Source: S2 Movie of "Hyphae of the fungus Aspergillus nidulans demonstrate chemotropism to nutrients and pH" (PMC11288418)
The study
The authors built a Y-shaped microfluidic device in which two media flow side by side without mixing, and film hyphae (the fungus's thread-like cells, which grow at their tips) to study growth and growth direction under different nutrients and pH.

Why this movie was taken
It tests two media that both contain a carbon source. The upper layer is minimal medium with 1% glycerol + 1% glucose (label "Gly + Glc"); the lower layer has 1% glycerol only (label "Gly"). Spores were trapped at the narrow parallel 5-µm channels at left; the two media merge in the 100-µm-wide channel to their right and flow towards the outlet. No mutant is named for this movie. Transmitted-light images with no fluorescent marker shown; neighbouring fields are tiled into one view, so brightness steps between tiles are not biological. The border between the layers is not drawn. One image per hour for 16 h at 30°C; frames appear to be duplicated. The printed clock appears to be hours:minutes. Scale bar 100 µm.

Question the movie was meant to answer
How do hyphae grow, and where do they extend over time, when these two media run side by side?

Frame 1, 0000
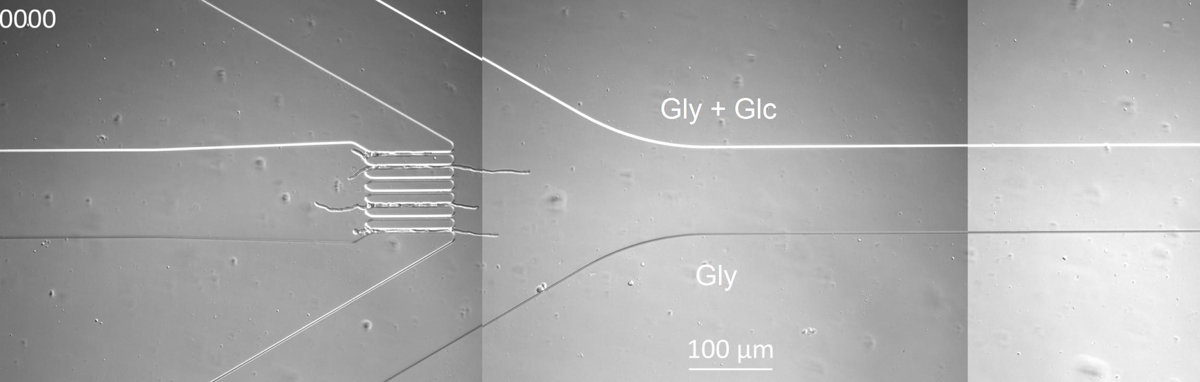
Aspergillus nidulans grows as hyphae, tubular cells that lengthen only at the tip. Spores trapped at the narrow channels germinate and send out germ tubes. In this fungus, motors carry secretory vesicles along microtubules and actin to the apex, where fusion adds membrane and wall-building enzymes while turgor pushes the soft tip forward. Both carbon sources support growth, but differently: glucose feeds straight into glycolysis and, in other work, represses genes for using poorer carbon sources through CreA, whereas glycerol must first be taken up, phosphorylated and oxidised and supports slower growth, with a specific growth rate of 0.11 against 0.23 per hour on glucose in bioreactors [PMC2585806]. With glycerol on both sides, the test is whether added glucose changes extension, branching or direction, rather than whether one side starves.

At the start the spores have already germinated. Three hyphae have left the 5-µm channels into the merging streams, the longest, from an upper channel, by roughly 90 µm, the lowest by about 50 µm and the middle one by less than 30 µm. They run nearly straight downstream, probably still set by channel confinement, so their headings do not yet show a preference; their unequal lengths may simply reflect germination time. At least three more hyphae grow out on the spore-loading side, the longest by about 60 µm, and the shared channel farther downstream is still uncolonised.

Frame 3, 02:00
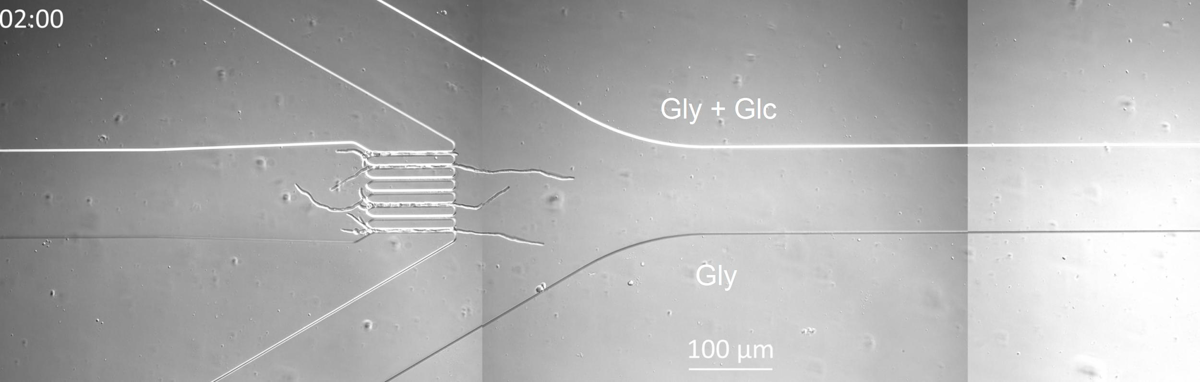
The three leading hyphae keep extending from their apices at nearly the same pace, so glucose gives no obvious speed advantage yet. The upper and lowest tips each gain about 27 µm per hour and the middle one about 24, evenly across both hours. If the streams meet near the midline, the lowest hypha is growing well on glycerol alone, though reserves or supply from behind could also support it.

Direction now varies. The middle hypha turns sharply toward the glucose side within the first hour and holds that heading, while the other two drift slightly toward the glycerol side. These opposite turns argue against a shared strong attraction and against flow simply setting direction. Probably each apex re-aims its vesicle supply and polarity markers, while the stiffened wall behind preserves the bend.

A tip is just emerging from the topmost channel. Hyphae on the spore side also lengthen, the longest more slowly at roughly 17 µm per hour.

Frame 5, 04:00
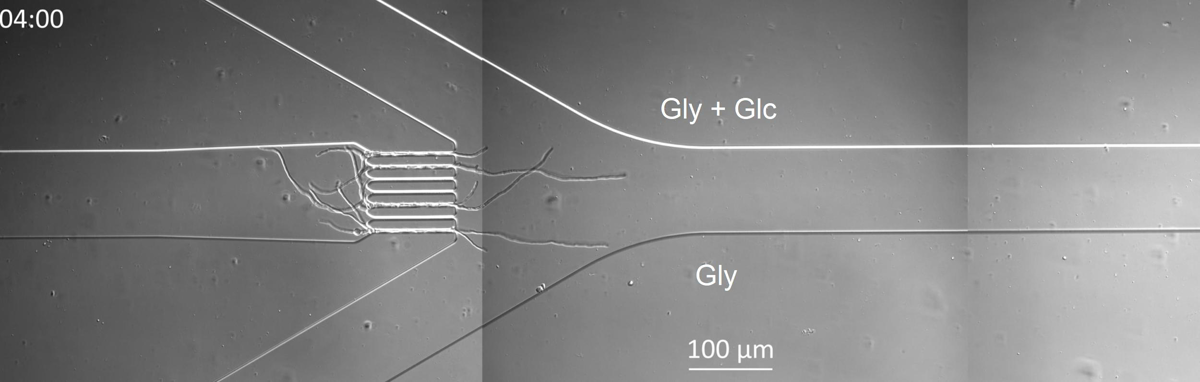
The hyphae are speeding up at the tip on both nutrients while more tips start to grow. The lowest hypha, probably in glycerol alone, gains about 34 µm and then 43 µm per hour, ahead of the upper one at roughly 29 then 34, so added glucose still brings no speed advantage. In models of germ tubes, a hypha whose whole length supplies vesicles to the apex accelerates continuously [PMC4364911], which could explain this shared rise.

The middle hypha meets the upper one by 03:00, then crosses it and keeps its heading toward the glucose-side wall, with no visible avoidance or fusion; it may pass at another depth. The upper hypha's earlier drift toward glycerol levels out, so it was not a lasting preference.

New tips also diverge: those at the topmost and middle channels angle toward glucose, while a second one at the lowest channel turns toward glycerol. A first small side bud also appears on the upper hypha by 04:00, about 27 µm from the channel mouth. Behind the channels, spore-side growth becomes denser, and its longest hypha reaches the wall and turns along it, showing contact guidance independent of the two streams.

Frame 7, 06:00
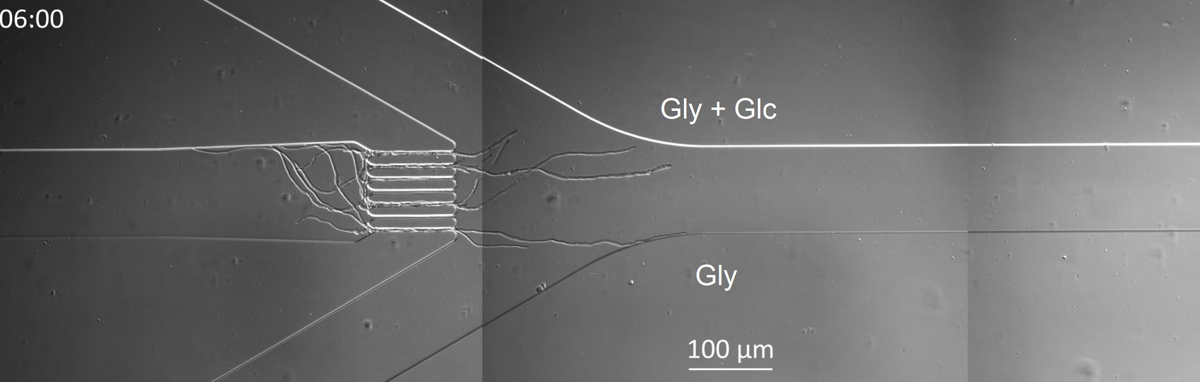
The hyphae keep extending well on both media, and their headings now reflect mechanics as well as tip steering. The lowest hypha, probably on glycerol alone, grows about 49 µm per hour. It meets the glycerol-side wall by 05:00 and follows it into the shared channel, where contact probably guides the apex. The middle hypha, toward glucose, gains roughly 49 then 43 µm per hour, while the upper one slows slightly to about 29 then 26. Such different rates within similar media suggest that each hypha's own supply matters more than added glucose.

Between 05:00 and 06:00 two free lengths of hypha swing in opposite directions and both end up aligned downstream. The middle hypha's part beyond its crossing with the upper hypha swings away from the glucose-side wall, and the second hypha at the lowest channel swings away from the glycerol side. Flow probably bends these flexible tubes. The middle hypha's first turn, near the channel mouth, stays in place, so only the distal length yields, perhaps because the crossing holds it.

The side bud on the upper hypha becomes a short branch, the first clear branching here. Other tips near the upper channels also angle toward glucose, one of them probably the second hypha from the middle channel, which has crossed the upper hypha. On the spore side, the wall-following hypha gains about 40 µm per hour, and others join it there.

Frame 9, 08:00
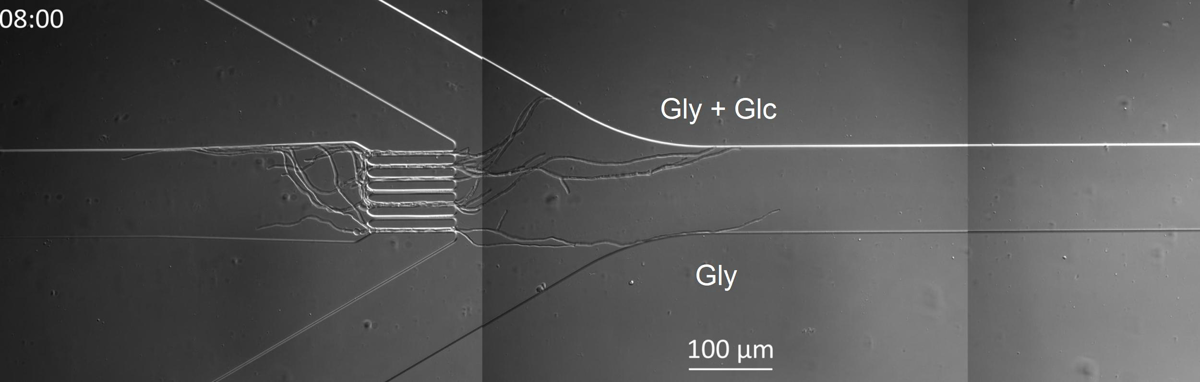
The colony now branches farther along its leading hyphae, as well as extending at their tips, on both sides. Around 07:00 small side buds appear on the upper and lowest hyphae, and by 08:00 they are short branches roughly 20 µm long. Vesicle supply probably now exceeds what one apex uses, so more polarity sites form behind it. These two branches point in opposite directions, each toward the channel interior, while branches nearer the channel mouths angle toward glucose, so branch direction shows no single shared attraction.

The lowest hypha remains the fastest, at about 55 then 60 µm per hour. It leaves the glycerol-side wall and angles inward, so wall guidance was only temporary. Its tip is still short of the midline, and straight growth past the wall's bend could contribute, so this is not clear attraction to glucose. The upper and middle hyphae converge at the glucose-side wall. Two other tips, one from the topmost channel and one probably from the middle channel, run together to that wall and begin to turn along it. The second hypha at the lowest channel, also in glycerol, gains only about 27 µm per hour, about half the leader's rate, so medium alone does not set speed. On the spore side, the wall-following hypha keeps about 42 µm per hour.

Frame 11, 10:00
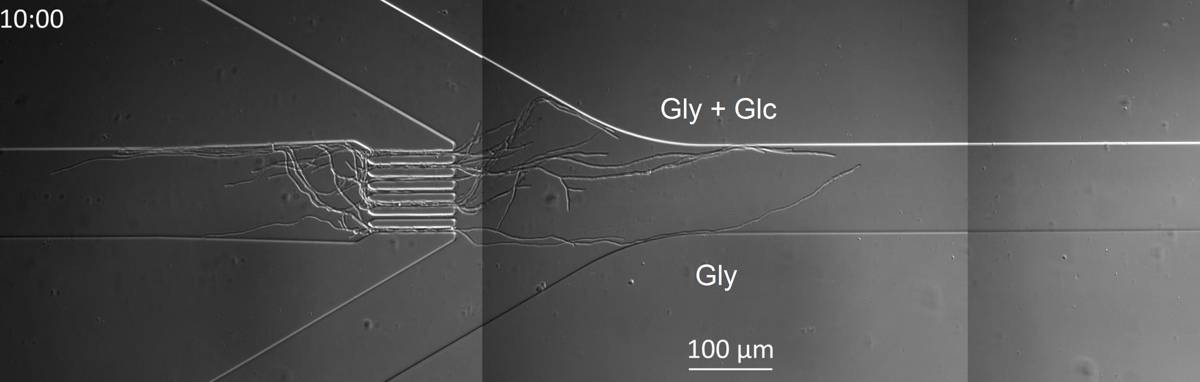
The fastest hypha now grows across the probable border between the two media, letting one cell sample both. The tip that ran along the glycerol-side wall keeps one diagonal heading, reaching the midline by 09:00 and about 23 µm from the glucose-side wall by 10:00. It gains about 58 then 53 µm per hour, so added glucose brings no immediate boost. Probably the cytoplasm and reserves behind it, still bathed in glycerol, feed the apex more than local sugar does. A steady course with no turn at the border is also weak evidence for attraction.

Along the glucose-side wall, the joined leading hyphae gain about 52 then 62 µm per hour, so both sides now grow similarly fast. Their tips angle slightly off the wall, toward glycerol, by 10:00.

The two opposed side branches now fare differently. The upper hypha's branch reaches about 24 µm past the midline into glycerol by 09:00 and then stops, while a side branch of its own grows downstream. The lowest hypha's branch, about 25 µm per hour, crosses into the glucose side by 10:00 and keeps growing. This fits a glucose advantage, but it is one pair of tips.

Branching increases most near the channel exits, where many new tips fan out, mostly toward glucose. Spore-side growth holds at about 42 µm per hour.

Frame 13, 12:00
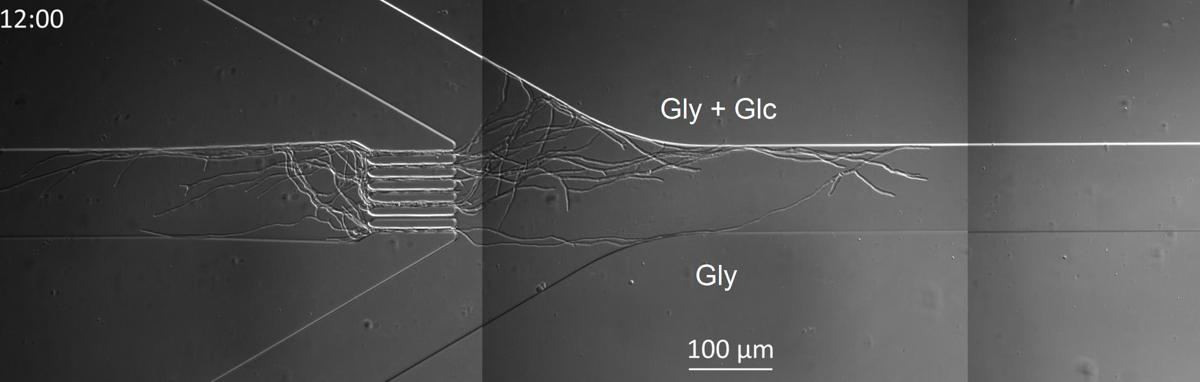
The crossing hypha now divides its growth among several tips. By 11:00 it has forked close to its 10:00 apex, and swellings just behind give rise to another branch by 12:00. Its original apex slows modestly, from about 53 to roughly 45 µm per hour, while the older branch gains about 30. Shared vesicle supply could explain this, though the swellings might instead mark stress or damage that disturbed the tip.

This branching follows entry into the glucose side, while the length still in glycerol bears only the one branch that formed near the channels. Added glucose may therefore promote branching more than speed, though age and supply could contribute. Direction still shows no simple attraction: the original apex follows the glucose-side wall, while both new branches head toward glycerol. The leading glucose-side hypha also angles inward, gaining about 70 then 42 µm per hour as a second tip appears beside its apex.

Near the exits, growth fills the glucose side. Many of these hyphae started from upper channels, but several came from the middle channel, whose mouth probably lies just on the glycerol side. From 11:00, tips reaching the wall of the glucose inlet bend upstream, against the flow, rather than toward the outlet. The leading spore-side hypha leaves view.

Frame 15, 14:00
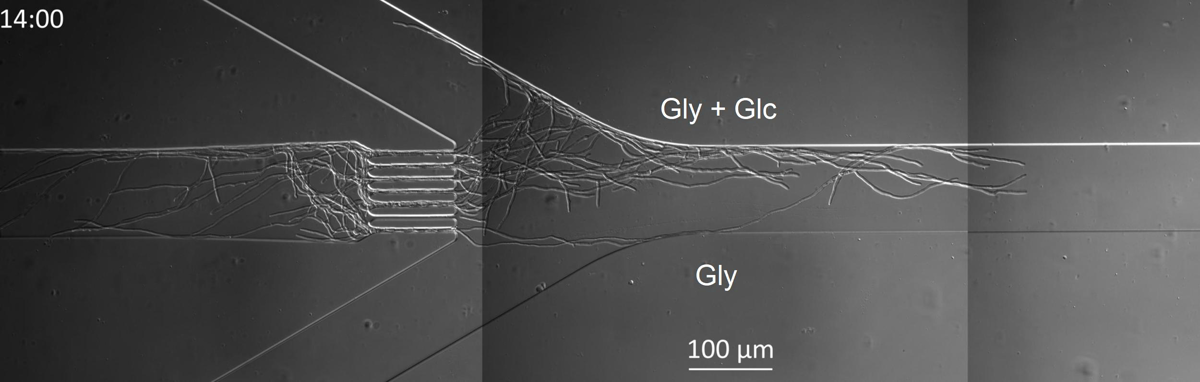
The fungus keeps adding growth on the glucose side, while tips that stray toward glycerol behave unevenly. The crossing hypha's longer branch dips about 10 µm past the midline, little more than the likely uncertainty of the border, then curves back at roughly 40 µm per hour. Its older bend stays in place, so the apex probably re-aimed its vesicle delivery; flow would at most align it downstream. The hypha's shorter branch gains about 10 µm, then stops, and the upper hypha's glycerol-pointing branch still does not grow. Yet near the exits one tip grows about 50 µm through the glycerol side until it reaches the lowest hypha, another side branch enters by nearly 30 µm in an hour, and a new hypha leaves the sixth channel into glycerol. Glycerol therefore does not stop tips, and competition with faster sister tips could explain the stalls.

Several hyphae grow up the glucose inlet, against its flow, the leader gaining about 60 µm in the last hour and starting to leave the wall. None enters the glycerol inlet. This fits a preference for glucose, though wall guidance and starting position still contribute.

Downstream, the glucose-side front advances about 115 µm over two hours. The glycerol side there stays nearly bare, while spore-side hyphae spread toward both walls.

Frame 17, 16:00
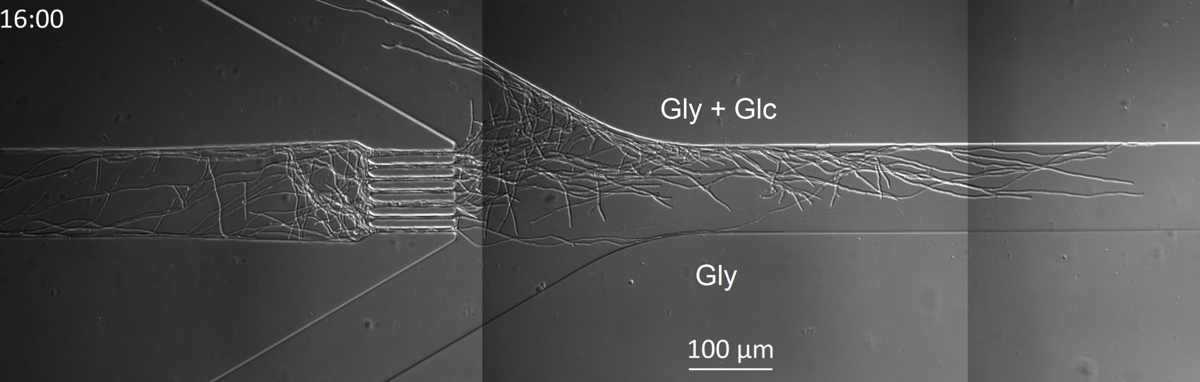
The colony still invests mostly in the glucose side, through branching and, at the front, faster extension, but it now also spills into glycerol. Near the channel exits and up the glucose inlet, new lateral tips thicken the mesh, while the glycerol side stays sparser and its inlet empty. Downstream, hyphae on the glucose side form a dense tuft of short branches just short of the crossing hypha, near the border, by 16:00. Richer carbon probably supplies enough vesicles and wall precursors to sustain many apices, although crowding and more founders on that side also contribute.

One downstream tip gains about 79 then 61 µm per hour, running parallel to the border and about 10 µm past the midline. A neighbour bends to the glucose-side wall and follows it, gaining about 84 µm per hour, and is slightly ahead by 16:00. The inlet leader, now well off the wall, leaves view, and a second hypha grows upstream in open medium, so wall guidance cannot fully explain this invasion.

Many tips now advance into glycerol. Several gain 10–25 µm, including the upper hypha's long-stalled branch, but one grows about 59 µm in the last hour back upstream through the glycerol side, and another gains about 30 µm and reaches the lowest hypha. The preference is a bias, not a barrier.

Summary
*A. nidulans* hyphae grow at their tips: turgor extends the apex while vesicles deliver membrane and wall enzymes, and new polarity sites farther back make branches. At 00:00 three hyphae had left the narrow channels. Until about 10:00 the colony mainly explored. Leading tips accelerated from about 27 to 50–60 µm per hour on both sides, probably as longer cytoplasm fed each apex. The fastest was the lowest hypha, probably in glycerol alone. Headings diverged, and walls and probably flow also redirected hyphae. The first side branch budded by 04:00 and branching spread from 07:00. By 10:00 the lowest hypha had crossed into the glucose side, where it forked and branched by 12:00.

From then on the fungus filled the glucose side by branching. It advanced downstream at up to about 84 µm per hour and, from 11:00, grew up the glucose inlet against the flow. By 16:00 a dense mesh occupied that side; the glycerol side was sparser, though more tips were entering it, and its inlet was empty. Spore-side hyphae also formed a network.

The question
Hyphae extend on both media, but the colony increasingly occupies the side with added glucose. At 04:00 and 08:00 hyphae grow well on either side, and the fastest is probably in glycerol alone, so glucose is not needed for rapid extension. At 12:00 and 16:00 branching and upstream growth concentrate on the glucose side.

The movie answers clearly where growth accumulates, but only partly why. Tips show a bias, not strict attraction: some stall or curve back near the border, while others cross the glycerol side, one at about 59 µm per hour. Upper channels supplied many founders, but middle-channel hyphae also went to glucose. Walls guide tips, and the border is not drawn; a dyed border in the study's pH movie lies close to the midline. A replicate with the media swapped would separate nutrient preference from starting position.

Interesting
First, the crossing hypha makes two branches within about 25 µm of each other on the glucose side, while over 400 µm of it in glycerol bears only one through 16:00. Branching may respond to local carbon even within connected cytoplasm. I am moderately confident of the pattern but less of the cause, since age or damage near the swellings could contribute. Switching the glucose stream on and off over one hypha while imaging a tip-polarity marker would test this.

Second, hyphae invade the glucose inlet against its flow, some in open medium, but none enters the glycerol inlet. This could reflect glucose sensing or simply more tips nearby. In the companion movie with no carbon below, a hypha follows the wall up the carbon-free inlet, so upstream growth itself does not require glucose there. I am sure of the difference, unsure of sensing. Swapping media, or giving both inlets glucose, and testing sensing mutants would help.

Third, early speed follows the individual hypha rather than its medium: two hyphae from the lowest channel, both in glycerol, differ about twofold. Supply from behind may limit extension. This is tentative, with few hyphae. Tracking many tips against hyphal length, and cutting hyphae behind the tip by laser, would test it.

